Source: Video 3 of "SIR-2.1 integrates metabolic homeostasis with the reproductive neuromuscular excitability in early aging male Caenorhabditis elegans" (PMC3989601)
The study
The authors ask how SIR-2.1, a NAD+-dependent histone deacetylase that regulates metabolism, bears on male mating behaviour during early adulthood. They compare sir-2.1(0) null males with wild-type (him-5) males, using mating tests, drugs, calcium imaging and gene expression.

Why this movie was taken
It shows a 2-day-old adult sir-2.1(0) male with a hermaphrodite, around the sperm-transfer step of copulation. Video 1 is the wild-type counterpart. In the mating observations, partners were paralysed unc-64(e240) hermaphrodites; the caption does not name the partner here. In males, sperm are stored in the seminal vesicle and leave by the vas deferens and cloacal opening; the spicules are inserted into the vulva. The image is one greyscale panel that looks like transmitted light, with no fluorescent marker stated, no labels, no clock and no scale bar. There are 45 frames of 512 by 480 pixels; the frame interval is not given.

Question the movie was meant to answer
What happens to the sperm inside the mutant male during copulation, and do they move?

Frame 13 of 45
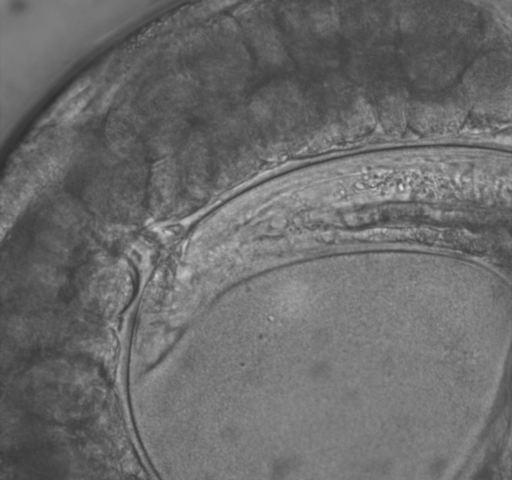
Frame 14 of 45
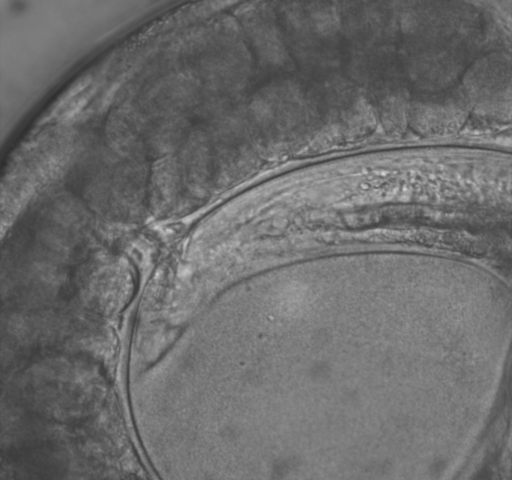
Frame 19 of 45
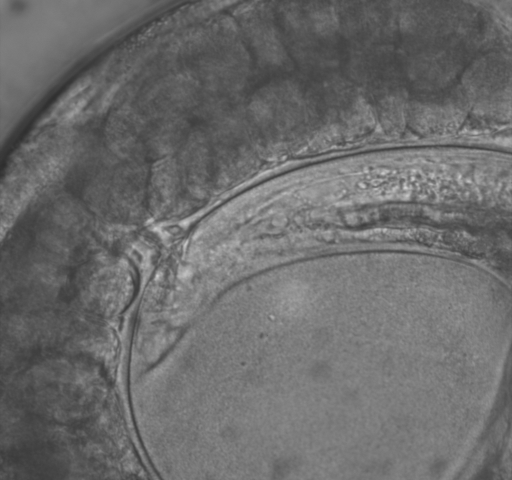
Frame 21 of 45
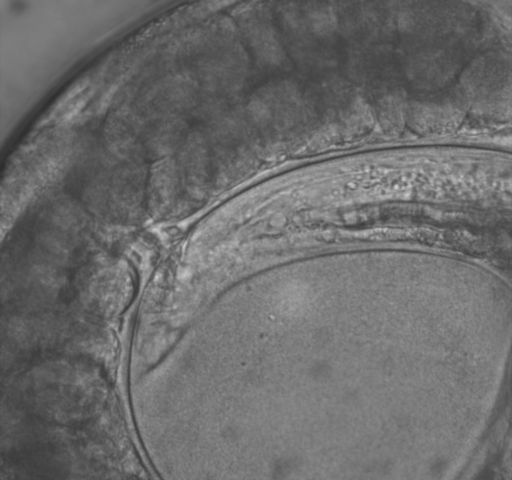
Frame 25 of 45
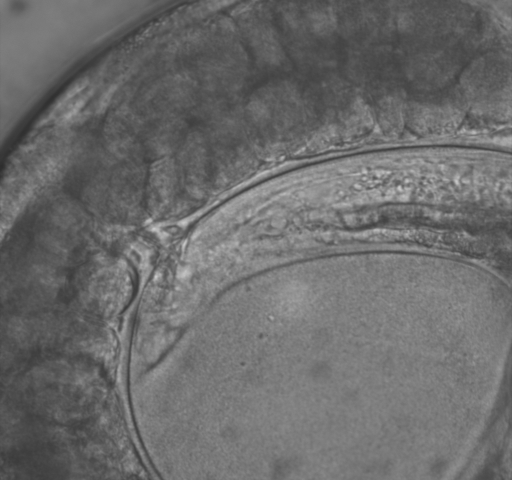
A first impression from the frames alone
The sperm store slides back and forth as a group, mostly in step with small tail movements, without emptying. Frames show the store going headward to an extreme near frame 16, tailward to frames 22-23, then headward again by frame 25. Neighbouring sperm keep their order and no file of sperm enters the paler duct region. The tail and presumed vulva move the same way but much less. Established knowledge: ejaculation needs the exit valve to open as well as force on the store. Inference: muscle contraction reaches the gonad contents but is not converted into one-way flow, as if drive and exit opening were uncoupled. This is more specific than simple absence of gonad activity, and could be a mating-stage defect in the mutant or a normal pre-release state.

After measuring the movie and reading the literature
Stored sperm rock back and forth without leaving
In one mating mutant male worm, the packed grains taken to be sperm slid back and forth together by up to about a fifth of his body width, several times, and none was seen to travel down to the exit; what drives this, and whether normal males do it too, is untested.

The needed control is missing: no opened movie shows a wild-type male between insertion and release with resolvable sperm. Nor is there a readout of muscle, pressure or valve in this male. So a mutant defect and a mechanism are both untested.

What is seen is one 2-day-old sir-2.1(0) male. Locked to his own gut, the front granule goes headward to x=370 at frames 15-16, tailward to 347 at frames 22-23 and back to 362 by frame 26: 23 px in a male about 100 px wide. All 6 usable granules of 8 tried turn together, with swings of 14-23 px. Adjacent gut shifts 0.8 px in x, tail 2-4 px. There are no repeated frames. Simple template matching gave much smaller motion; I attribute that to stationary texture, since the small-patch tracks agree with granules followed by eye.

The rocking recurs, with headward peaks near frames 3, 15-16, 26 and 39-41. In frames 1-6 one of the six tracks disagrees. The front ends 10 px tailward, less than one swing. No file of sperm was seen in the paler duct, though one sperm could be missed.

Being in step is the weaker part. In frames 13-25 the front granule follows tail height (r=-0.95), presumed vulva (-0.97) and male width (0.67-0.84). Over the whole movie these fall: tail y -0.71, tail x 0.35, vulva x -0.17. Partner eggs (0.95) and medium specks (-0.90) also correlate in that window, and gut and duct heights fit best at other lags. With 3-4 cycles I infer, at about 0.55, passive displacement by small body movements with outflow resisted. Gonad squeezing and unseen muscle remain open.

In wild-type Video 1 the duct segment nearest the tail has 63 tailward, 4 headward and 92 zero steps of 159; segments nearer the head have 53/4/100, 31/1/127, 3/4/145 and 0/3/152. The method finds flow, but that male is already transferring. Videos 2 and 5 cannot test it.

The source says mutant sperm get stuck and do not drain because muscles pinch the opening, so drive without release is its own argument (also). Left as new is only the reversal, not found there or in passages of three related papers. Their movies were not seen. This is a small, real observation, probably ordinary mechanics.

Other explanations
1. Active squeezing by the gonad itself, about 0.2. For: displacement is many times local tissue motion and largest at the front; valve calcium rises on insertion are known. Against: the granules turn in the same frames, with no travelling wave, and move with tail and width in f13-25.
2. Drive from muscle outside the frame or intestinal muscle, about 0.2. For: intestinal muscle squeezing is proposed to support sperm movement; coupling is not specific to the tail. Against: gut beside the store moves 0.8 px along the image axis, though 2.3 px across it.
3. Drift, focus or splicing alone, under 0.03: gut-registered motion of 14-23 px, no repeated frames.
4. Separate question of identity, about 0.1: granules are secretory vesicles, not sperm, or lie in the upper duct and not the seminal vesicle. No marker; the boundary was not identified.
5. Separate question of genotype: a normal pre-release state. Undecided; no control at that stage.

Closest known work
Nearest: PMC3989601 (source, passages and 3 figures opened): same mutant and movie, same failure to drain; left as new is only the repeated headward-tailward reversal of the store in one male.
PMC1564418 (opened, passages): wild-type initiation, release and continued transfer; failed release leaves sperm in the vas deferens; no reversal in passages read.
PMC4103683 (opened, passages): valve and its calcium; sperm retained in the vas deferens after linker cell ablation; no reversal in passages read.
PMC5295609 (opened, passages): intestinal muscle squeezing may support sperm movement; the double-headed arrow is not explained as reversal in the passages read, and that figure was not viewed.
PMC3219595 (search opening only): seminal fluid protease. Supplementary movies of these papers were not seen and could show the same rocking.

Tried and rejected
First regions missed the store. Matching to one fixed frame gave small, inconsistent motions at scores near 0.5, and wide-window frame-to-frame matching also gave small steps; both disagree in size with the accepted tracks, and I attribute this to stationary texture in the same place. Subtracting most of the time median and following small patches gave the accepted tracks, which agree with granules followed by eye. Male-width picking jumped in late frames. Video 2 kymographs show slow body shift only. Six searches found no matching report.

